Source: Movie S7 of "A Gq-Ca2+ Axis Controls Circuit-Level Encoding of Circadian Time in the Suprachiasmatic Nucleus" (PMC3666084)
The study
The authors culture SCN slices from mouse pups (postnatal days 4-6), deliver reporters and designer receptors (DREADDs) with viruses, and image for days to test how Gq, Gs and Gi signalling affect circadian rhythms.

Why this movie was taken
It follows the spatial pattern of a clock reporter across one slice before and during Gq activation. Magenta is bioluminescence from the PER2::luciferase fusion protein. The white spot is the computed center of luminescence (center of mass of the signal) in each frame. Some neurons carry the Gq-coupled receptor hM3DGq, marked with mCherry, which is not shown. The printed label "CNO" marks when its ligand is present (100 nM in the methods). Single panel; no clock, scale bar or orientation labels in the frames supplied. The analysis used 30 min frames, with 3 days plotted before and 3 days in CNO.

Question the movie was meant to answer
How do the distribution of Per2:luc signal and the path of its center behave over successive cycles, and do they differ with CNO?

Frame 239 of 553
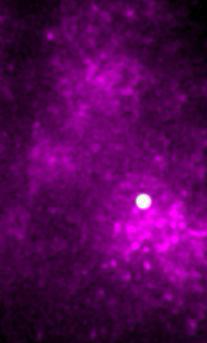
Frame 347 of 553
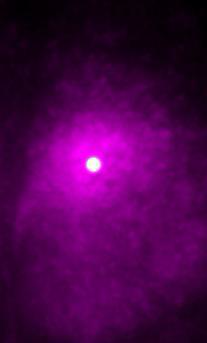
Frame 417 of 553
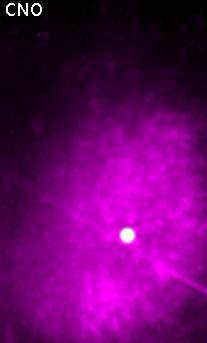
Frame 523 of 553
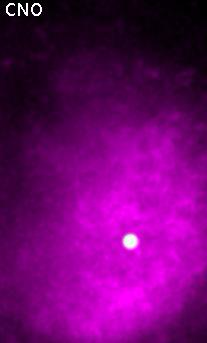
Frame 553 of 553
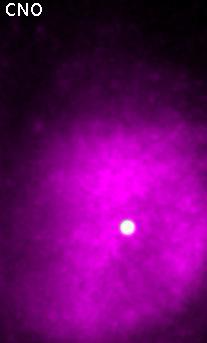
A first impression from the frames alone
The patch seems to be reached by a slow moving focus of PER2 rather than brightening in isolation. Seen: after the break, a strong focus in the outer limb of the band (frames 363-379) lies progressively farther out and toward the late-group side in frames 395, 411 and 426, where it is the patch. The kymograph agrees: in the first CNO cycle the bright zone starts nearer the tissue center and reaches the outer margin many frames later, a slant that is smaller in the next two cycles. The passage takes most of a day, much slower than the baseline handover. Inference: coupled cells may be recruited or delayed one after another, as in a relay of neuropeptide signalling. A gradient of independent phase delays would look the same.

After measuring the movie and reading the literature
Two staggered regions can mimic a moving focus
In one brain-clock slice given a Gq-activating drug, the brightest lower spot seems to slide to a new ventral place over most of a day, but small-area timing falls mostly into two groups that peak at different times, so a signal travelling between cells is not shown.

First, what cannot be tested: this movie has no receptor image, no usable single-cell traces and no blocker condition, so cell-to-cell relay is untested. Everything below concerns one slice.

In ordinary cycles PER2 light begins dorsomedially, spreads through a band with a ventral limb, and ends in a lateral group (dorsal up, lateral right). In the first cycle after the break, the reader saw a focus leave the limb and become a ventral patch. The appearance is real: the lower maximum goes from (255,78) at frame 372 to (263,99) at 400 and (296,108) at 428, while tissue texture there moves about 1 pixel.

It is not well described as one travelling focus. Of 81 small tiles, 38 peak at 370-388, 38 at about 416-425, and only 5 between. The focus slides sideways inside the limb, then jumps to the patch between 396 and 400. In cycles 2 and 3 the patch returns in place, with limb-to-patch intervals of 38, 39 and 32 frames over the three cycles. I favour two staggered phase groups, made to look like movement by separate scaling of each frame.

Several measurements count against me. Delay grows with distance in 3 of 3 CNO cycles, though two groups would also give this; half-rise times are graded; cycle 3 is less clearly two-grouped. Two fixed components explain 89%, less than a pure crossfade. An early estimate of absolute brightness gave a flat patch, but other noise regions gave changes from 0.72 to 1.19, and no correction gives 1.32. The limb's fall holds in all versions; whether the patch brightens does not. The patch/limb ratio doubles regardless. In baseline cycles the order is reversed in 5 of 5, weakly in two.

Timing matters. A 2-pixel jump at 347/348 fits the join of manually aligned stacks. Fig. 6D begins its CNO path where the spot lies at 343-348, but the label begins at 386; in Cry1, jump and label coincide. The shift therefore probably lies wholly within CNO and the label about 19 h late. This is inference.

The Cry1 movie shows no matching shift, 0 of 1. The paper reports ventral displacement, slower CRE induction in receptor-negative cells and a spread model, but not this order. Hamnett 2019, the nearest paper opened, reports similar re-phasing after VIP, with sustained effects that survive TTX. What remains is a local detail of a known reorganisation.

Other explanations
1. Relay by coupled cells (about 18%). For: delay grows with distance in 3 of 3 CNO cycles, graded half-rises, slower CRE induction in receptor-negative cells over hours and the authors' spread model. Against: 5 of 81 tiles with intermediate peaks, jump in focus, no clear lead-in in later cycles. The published CRE difference is in rate within 4 h (Fig. 3B), not a day-long spatial passage. Needs single-cell maps, receptor image and blockers; none can be run here.
2. Ordinary baseline wave slowed by CNO (about 7%). For: baseline limb share peaks 263, 265, 267 along the limb. Against: limb-patch order is reversed in 5 of 5 baseline cycles, weakly in two.
3. Drift or focus change (about 3%). Against: about 1 px local movement and texture correlation 0.79-0.92; the 347/348 jump precedes the shift. Focus was not measured directly.
4. Display scaling alone (about 2%). Against: patch/limb ratio doubles whatever the gain.

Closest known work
PMC6358603 (opened; Hamnett 2019; nearest): VIP on PER2::LUC slices disrupts the wave at once, shrinks the center-of-mass path, turns it dorsolateral-ventromedial and disperses cell phases, 'mirroring' Gq DREADD; sustained effects survive TTX and are called cell-autonomous. Same kind of regional re-phasing; differs in stimulus, and the passages read give no local limb-to-patch sequence.
PMC3666084 (opened; source): ventral displacement, trans-neuronal CRE kinetics and spread model; not the local order.
PMC7341843 (opened, passages): VIP cells lead VPAC2 cells in the normal wave.
PMC4159586 (opened, passages): regional clusters in normal and mutant slices.
PMC9578605 (search opening only): regional period differences in rat SCN.
Left as new: only the local order in one slice, with limb-patch timing reversed from baseline.

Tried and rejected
Drift: rejected by whole-frame and tile registration. Duplicate frames: none; saturation under 1% of pixels. White spot: whole-slice average, cannot show a local focus. Synthetic moving and crossfade controls: data intermediate. Noise-calibrated absolute brightness: tried with four corners and three filters; not stable for the patch, so dropped as evidence. Background offset (0.5, 2, 5 percentile): ratio unchanged. Cry1 repeat: absent. Share traces sum to a constant, so opposed timing is partly built in; gain-free ratio used as a check. Phase maps of cycles 2-3 have low relative amplitude and are not relied on.

